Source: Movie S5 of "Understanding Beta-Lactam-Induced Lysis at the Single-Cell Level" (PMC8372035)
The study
The authors combine a mechanical model with single-cell imaging of E. coli treated with cephalexin, a β-lactam that blocks penicillin-binding proteins, including the division-specific PBP3. They test whether turgor pressure, mechanosensitive channels and cell shape affect how cells respond.

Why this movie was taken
It shows a representative population of the Δ7 strain, in which seven mechanosensitive channels (MscS, MscL, MscM, MscK, YnaI, YbiO, YbdG) are deleted, after cephalexin treatment (50 µg/mL), for comparison with wild type. It is a single panel that appears to be phase contrast, with no fluorescent marker; cells look dark on a grey background. The cells were probably under an LB-agarose pad containing the drug, at 37°C. Frames are 1 min apart for about 45 min; the printed clock is minutes:seconds. The exact delay between drug exposure and 00:00 is not stated. The field is about 127 × 94 µm; scale bar 20 µm.

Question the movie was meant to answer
How do cells lacking these channels change in shape and integrity over time under cephalexin, and does this resemble wild type?

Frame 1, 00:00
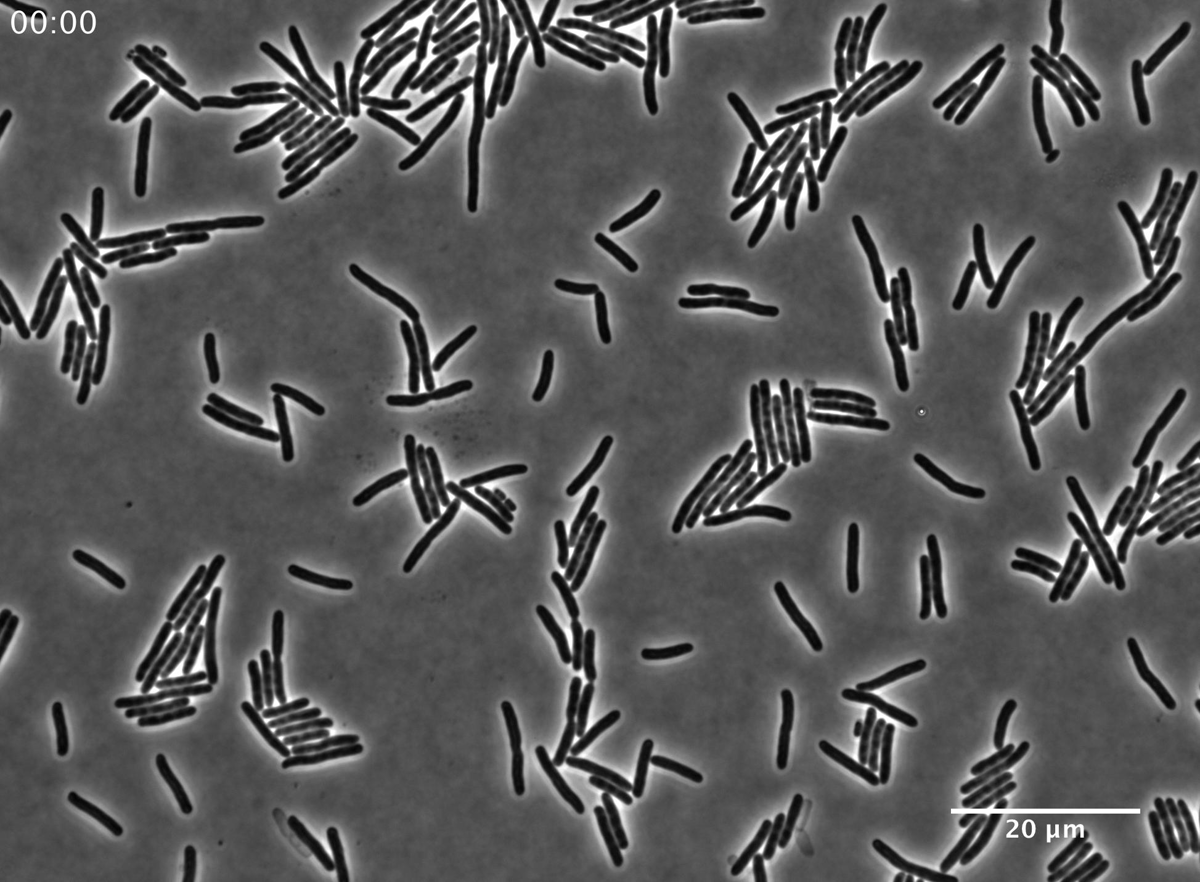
Each E. coli cell here is a pressurised rod: turgor pushes the inner membrane outward against a thin peptidoglycan wall, which the outer membrane helps to support. Growth requires cutting this mesh and inserting new strands. PBP2 works along the sides with the MreB machinery, while PBP3 (FtsI) builds the septum with FtsZ. Cephalexin mainly blocks PBP3, so cells should keep elongating without dividing; in other work, the wall eventually fails, often near midcell, and membrane bulges out before lysis. Mechanosensitive channels normally open under membrane tension and release solutes. Δ7 cells lack seven of them, so the movie tests whether losing that safety valve changes bulging or lysis.

At this point nearly all cells are intact: they are smooth, evenly dark rods, which in phase contrast means they retain their dense cytoplasm, and I see no clear bulges. Many are roughly 5–8 µm long and a few are longer, so filamentation may already have begun, though fast growth in rich medium also makes long cells and the exposure time is unknown. Side-by-side clusters probably hold sisters from earlier divisions. A few pale, rod-shaped outlines beside dark cells are probably ghosts that lost their contents before filming, so lysis is rare so far.

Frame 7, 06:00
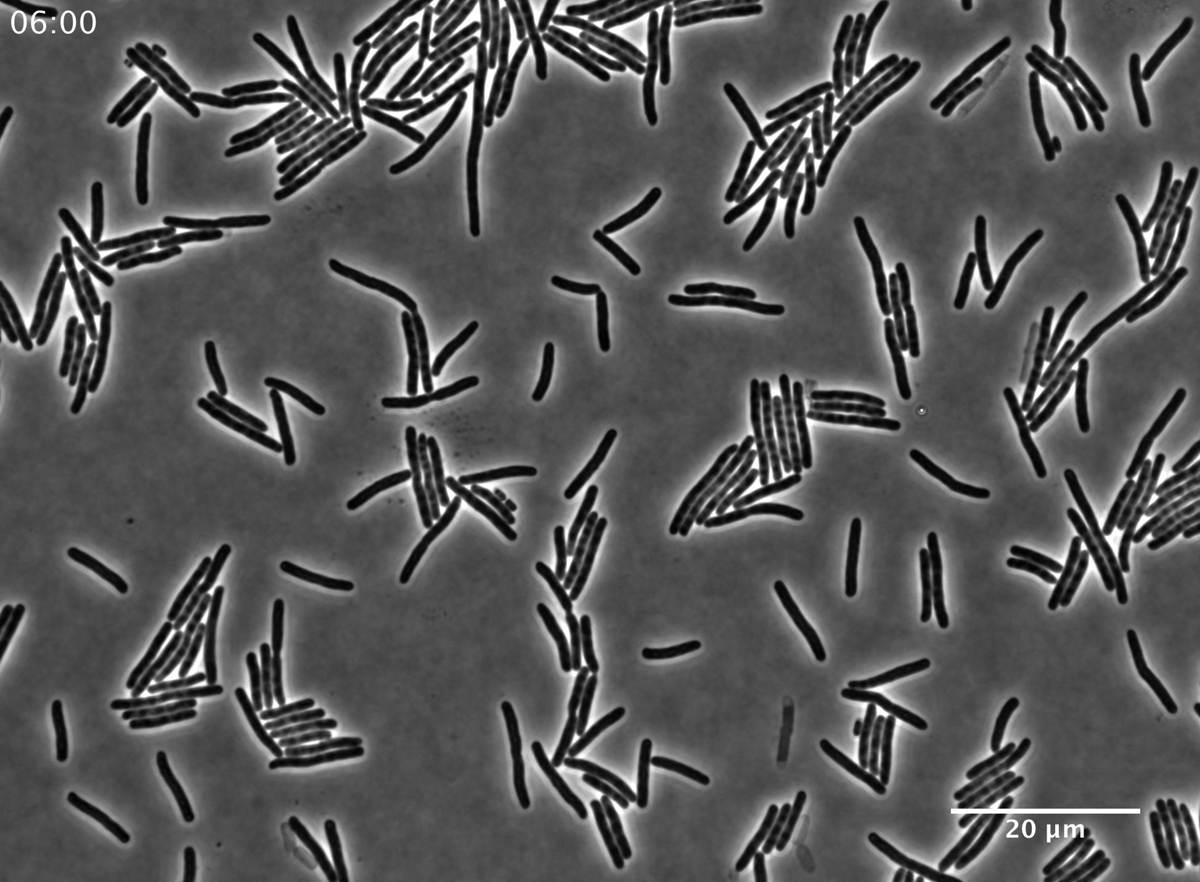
Most cells keep inserting side wall: rods that can be measured end to end lengthen by about 15% in 6 minutes, a doubling time near 29 minutes, with no clear new divisions. This fits blocked PBP3 with PBP2-driven elongation still working, though the interval is too short to prove a division block.

A few cells now fail, and they fail abruptly. One at the edge of a cluster turns pale between 01:00 and 02:00, a solitary rod between 04:00 and 05:00, and one beside its neighbours by 06:00. Each loses most of its phase density within one frame, so its envelope has opened and dense cytoplasm has escaped. The solitary ghost is about a tenth shorter than the living cell, as expected when turgor no longer stretches the wall, and its remaining contents have drawn back from both poles, leaving pale, empty wall caps.

I see no clear bulge beforehand, but the first ghost carries a tiny dark knob on its flank near midcell, probably membrane or cytoplasm caught at the site that gave way. Neighbours of ghosts stay dark, so failure is cell-by-cell. Only a wild-type comparison could link it to the missing channels.

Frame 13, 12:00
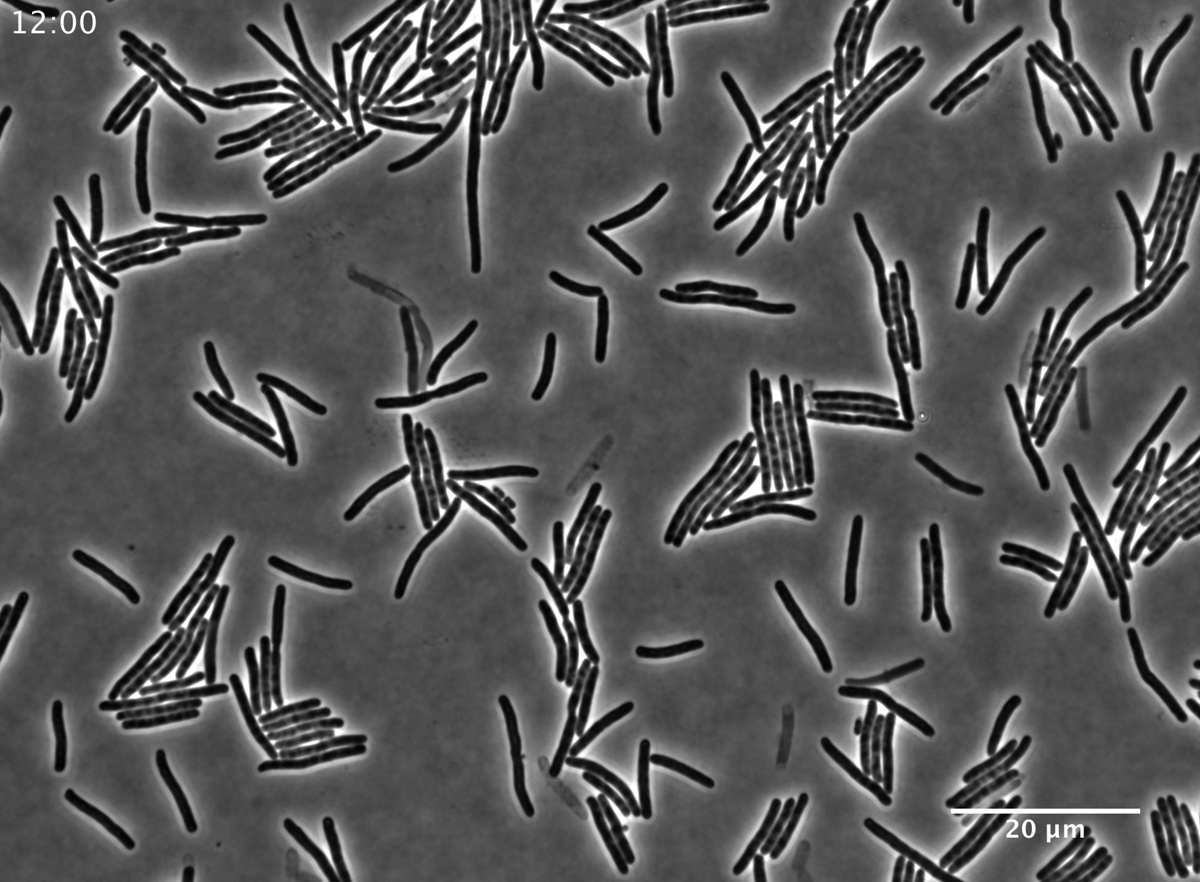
Lysis is now becoming more common while survivors keep elongating: isolated rods lengthen by roughly another 15%, with no clear new divisions, as expected if PBP2-driven side-wall growth continues with PBP3 blocked.

Some rods now show a step before failure. One long cell carries a tiny bump on its flank near the middle at 07:00 and is a ghost at 08:00. Another carries a small bump near midcell at 08:00–09:00 and is a pale ghost by 10:00, with the knob still attached. The inner membrane is probably pushing through a local wall defect, perhaps at a stalled division site, and holds only a minute or two before rupturing. By 12:00 further rods bear such bumps while still dense.

The cell touching the end of the first long rod empties with it by 08:00, leaving nearly continuous ghosts; they may be sisters still joined by an unfinished septum. The adjacent cell pales slightly at 12:00, and other ghosts appear elsewhere, while many close neighbours stay dark. This still suggests that each cell or joined unit fails on its own schedule, probably set by local wall damage.

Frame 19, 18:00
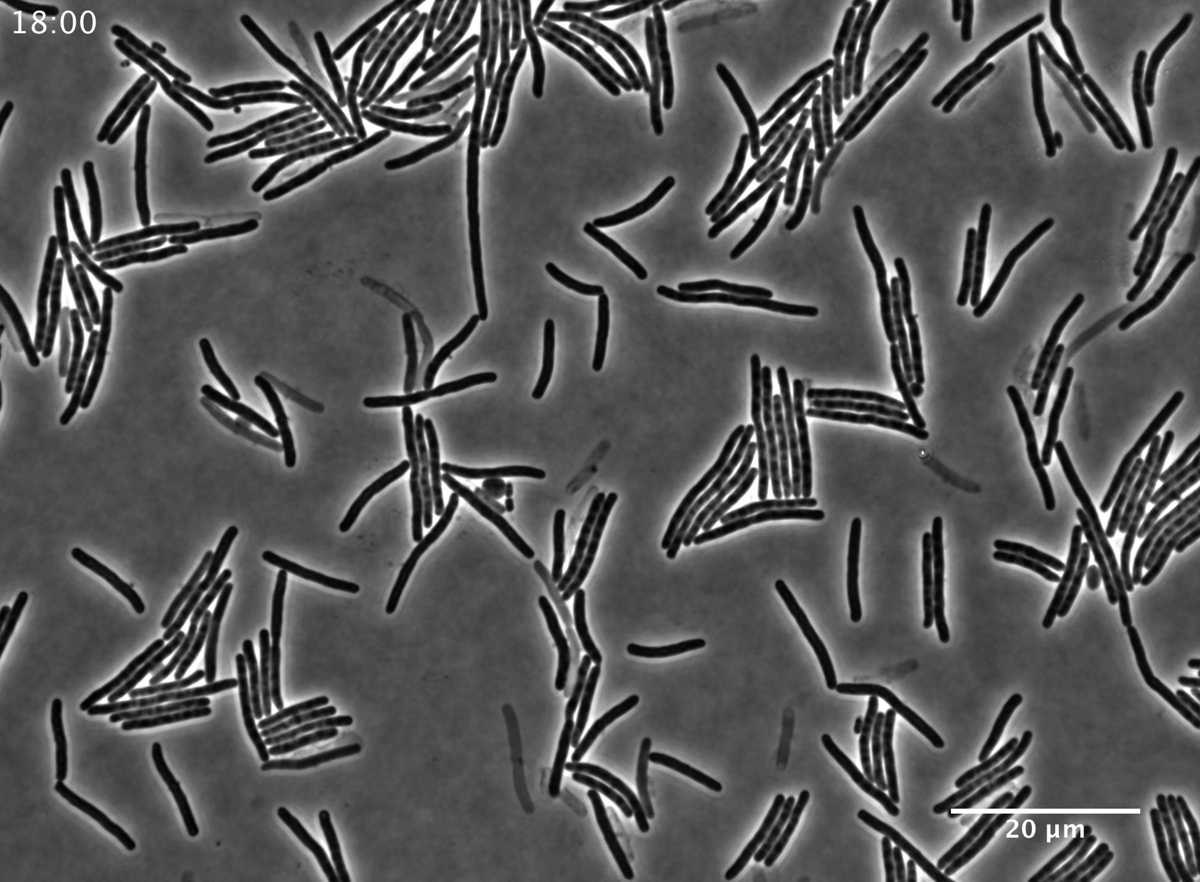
Lysis is now spreading, and several cells show the step before it: the envelope balloons outward while still holding dense cytoplasm. One isolated long rod bears only a small bump near midcell at 12:00–13:00, a dark bulge by 14:00 that lasts through 17:00, and is a slightly shortened ghost by 18:00. Others burst faster: in one cluster a small protrusion at 12:00–13:00 becomes a large bulge seen only at 14:00; a neighbouring cluster holds one from 13:00 to 15:00; and one several micrometres across appears only at 17:00, as the rod feeding it pales. Probably, turgor drives membrane through a wall gap and water and cytoplasm enlarge it until the membrane tears. Bulge lifetime would then depend on gap size and remaining membrane strength.

A solitary rod pales between 12:00 and 13:00 without ever ballooning; it keeps only a slight knob on its flank at midcell, so its membrane probably tore as soon as the gap opened. Survivors still lengthen by roughly 15%, and a new bulge stands in a central cluster at 18:00. Δ7 cells can therefore bulge without these channels, but whether bulges last longer or shorter than in wild type remains open.

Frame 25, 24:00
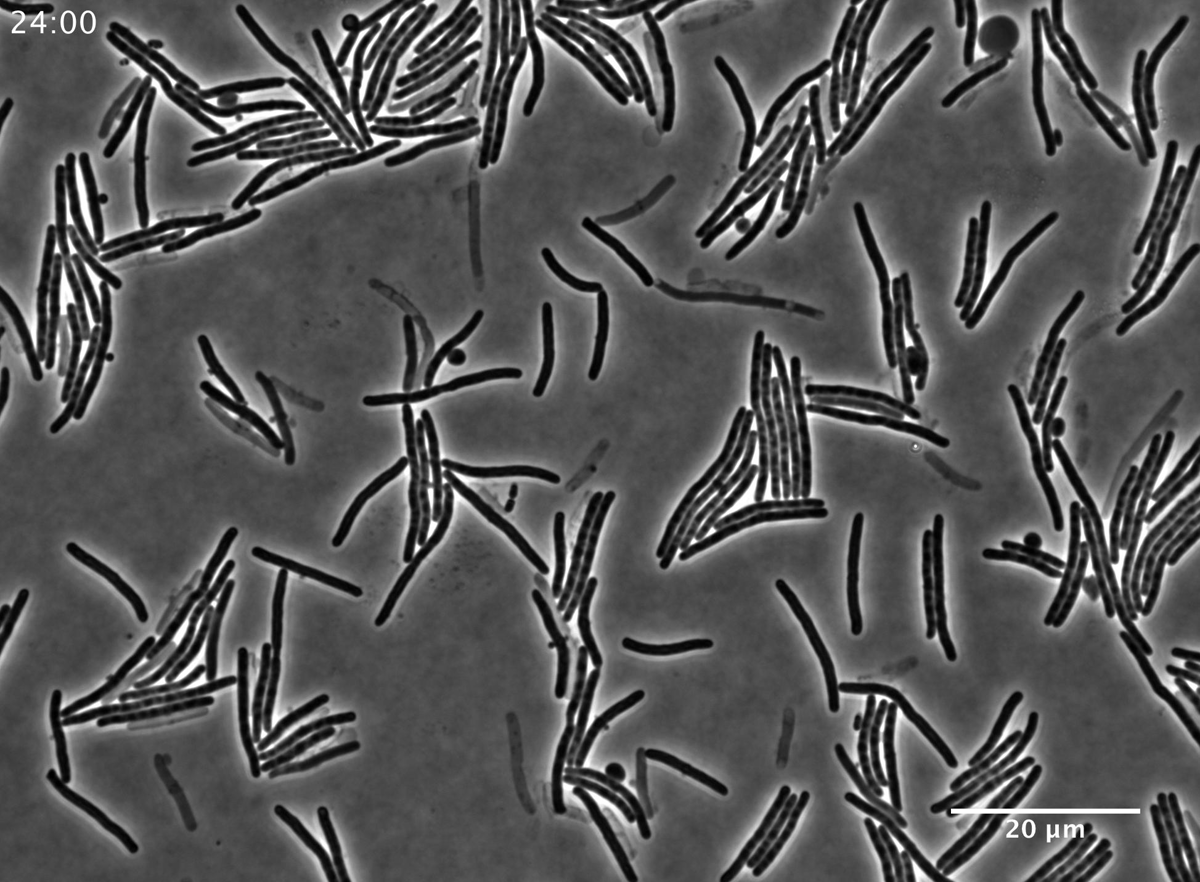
Bulging is now the dominant visible route to failure: at 24:00 at least half a dozen cells in different clusters carry round, dark bulges, while intact isolated rods have lengthened by roughly another 15%.

One long rod shows the mechanics. It is intact at 19:00, has a bulge several micrometres wide at 20:00, and is a ghost by 21:00. As the bulge expands, its free end pulls back by 2–3 µm, so bulging probably relieves turgor and lets the stretched wall shorten while cytoplasm moves into the bulge. Another bulge, first clear at 22:00, reaches about 4 µm and is paler than intact rods at 24:00. That suggests water entry is diluting the contents.

The central-cluster bulge persists through 23:00 and is gone by 24:00, so bulge lifetimes range from about a minute to at least five. Two touching rods empty a minute apart without a large bulge beforehand, so large, lasting bulges are not obligatory.

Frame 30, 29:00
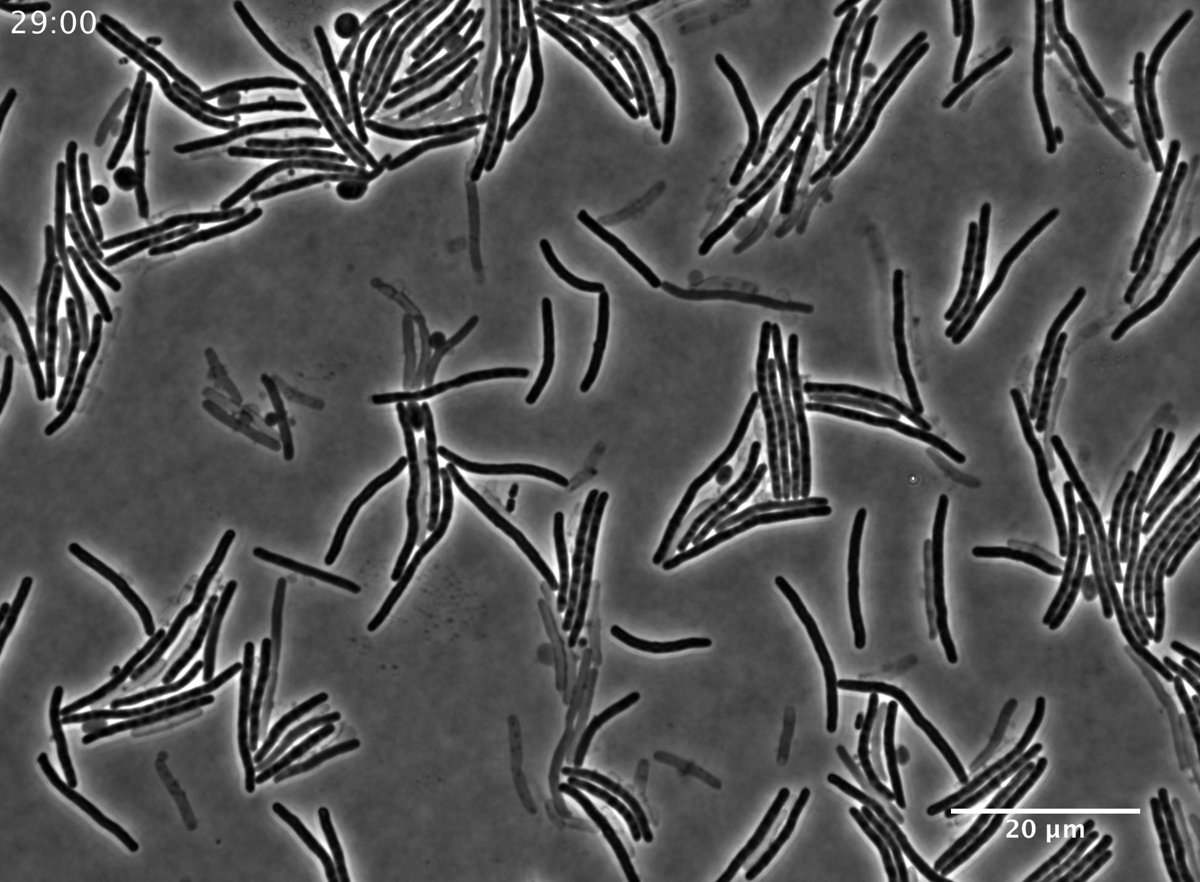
Lysis now outpaces growth: survivors still elongate by about 15% without clear divisions, yet the total area of dense cells peaks near 27:00 and starts to fall as more rods empty than new wall can replace.

One small bundle shows how independently cells fail. A cell there holds its dark bulge through 26:00 and is a ghost by 27:00. The long rod beside it shows only a slight, pale bump at 27:00 and has emptied by 28:00, while a third rod touching it stays dense. The large, dilute bulge bursts by 25:00, but another survives until 27:00, again suggesting variable membrane strength or wall-gap size.

Losing a bulge need not empty the rod at once. A curved rod loses its dark sac between 26:00 and 27:00 yet stays dense; a second bump is then visible on the opposite flank at the same level, and it swells as the rod pales at 28:00. The first opening probably resealed, while the weak band may run around much of the wall.

Other groups fail nearly together: a zigzag group is all ghosts by 28:00, and a chain of touching rods pales in steps from 27:00 to 29:00. Close kin probably share age and wall damage, or remain joined by unfinished septa; disturbance from a bursting neighbour is also possible.

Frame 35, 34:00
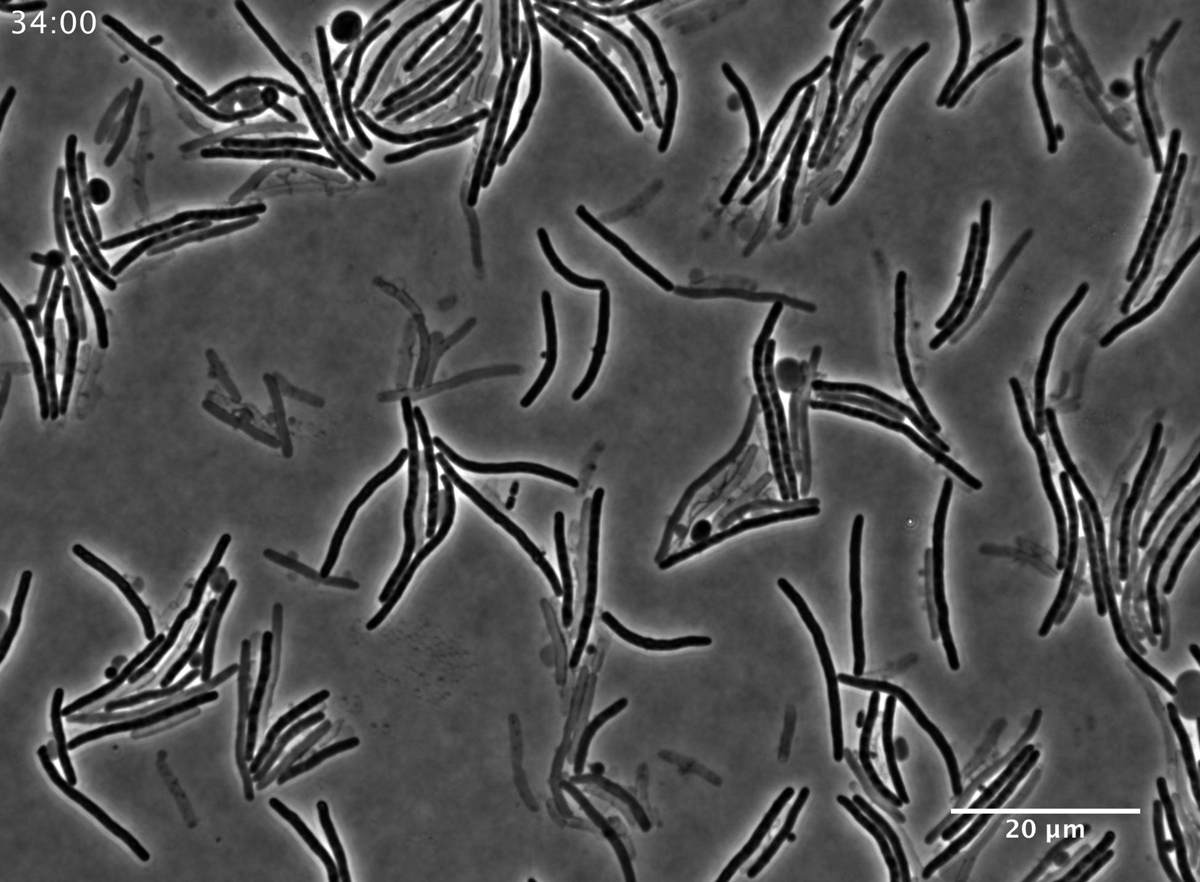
The population is now losing cells in groups, while most survivors keep growing: isolated rods typically lengthen by about 13% in 5 minutes, a doubling time near 28 minutes, with no clear divisions. Death therefore does not wait for a general growth arrest; continued expansion probably keeps loading the weakened sites in the wall. At least one isolated rod, however, has stalled near 14 µm; it bears a pale bleb on its flank but keeps its cytoplasm, so it may have leaked and lost turgor without emptying.

Bulge lifetimes still differ widely. One rod beside a dense bundle swells to several micrometres by 31:00 and is a ghost by 32:00. Two dark bulges in neighbouring crowded clusters last the whole interval, and one widens without obvious dilution, so its membrane is probably still sealed; a third at the edge of the same crowd bursts by 32:00. In the stack of parallel rods next to the triangle of cells, a bulge appears at 31:00 and remains as a pale sphere at 34:00 beside emptied rods, so membrane can outlast much of the density loss.

A rod lying against an old ghost shows only a tiny bump at 32:00 before emptying by 33:00. Several triangle cells empty between 33:00 and 34:00, again suggesting shared wall damage, unfinished septa or disturbance by neighbours.

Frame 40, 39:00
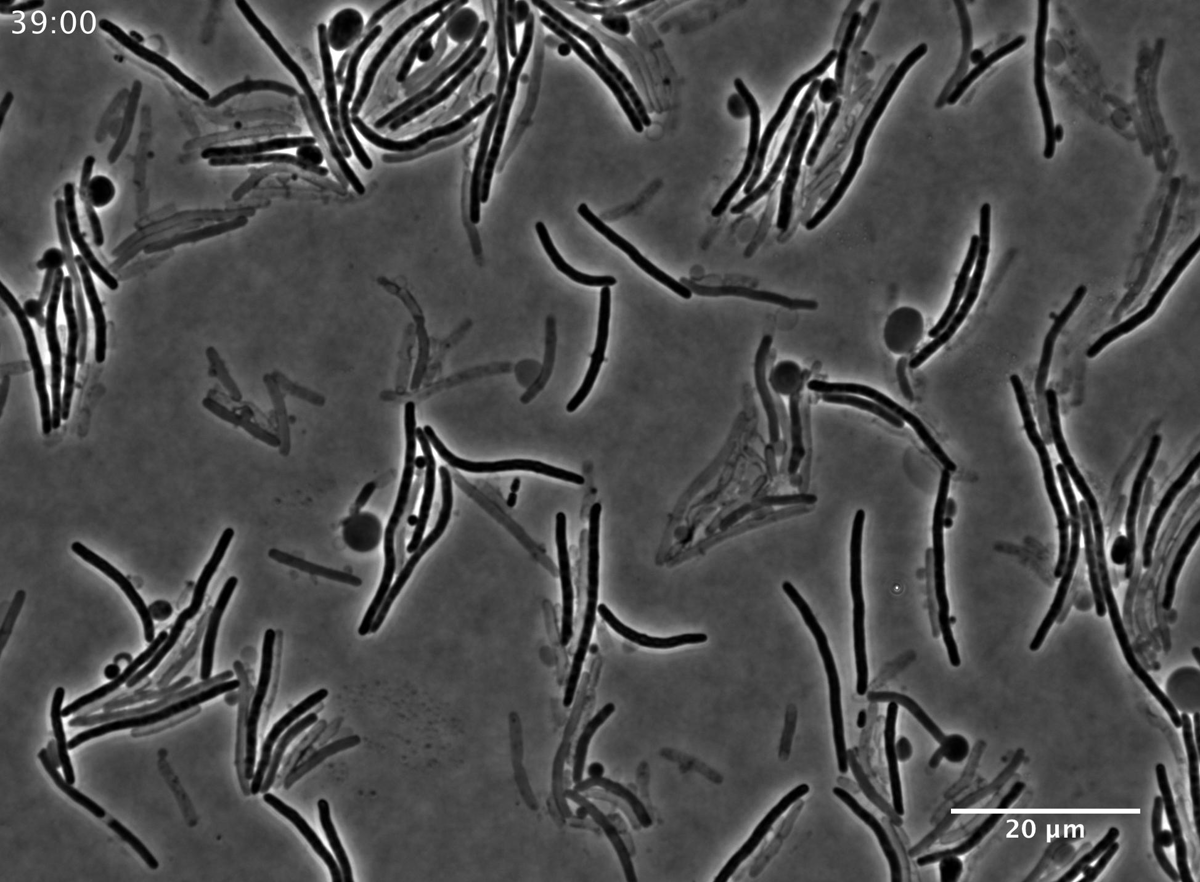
Lysis is now consuming whole groups, and bulge formation often is not the end: the membrane sac can outlast the rod that feeds it. One intact long rod throws out a bulge about 4 µm wide between 36:00 and 37:00 and collapses to a short visible stub. The sac persists through 39:00, slowly paling, so turgor probably drives most of the cytoplasm into it through a large wall gap. A similar sac beside a pair of dense rods lasts from 35:00 to 39:00, but another of this size, present by 35:00, bursts by 37:00.

Elsewhere a bump grows into a dark bulge by 35:00; by 36:00 rod and bulge pale together, yet the bulge keeps its round outline. It has probably leaked through a small hole or resealed after losing contents. The triangle's bulge and edge cells empty by 36:00; its remaining long rod bulges at 38:00 and empties by 39:00.

Growth has become uneven: many isolated survivors lengthen 11–17%, but others gain little or nothing, probably because their envelopes leak. One rod that was continuous at 38:00 shows a narrow pale gap at 39:00 while its far end pales. Its contents have drawn apart inside the rod's outline, which looks like the start of slow emptying, not a completed division.

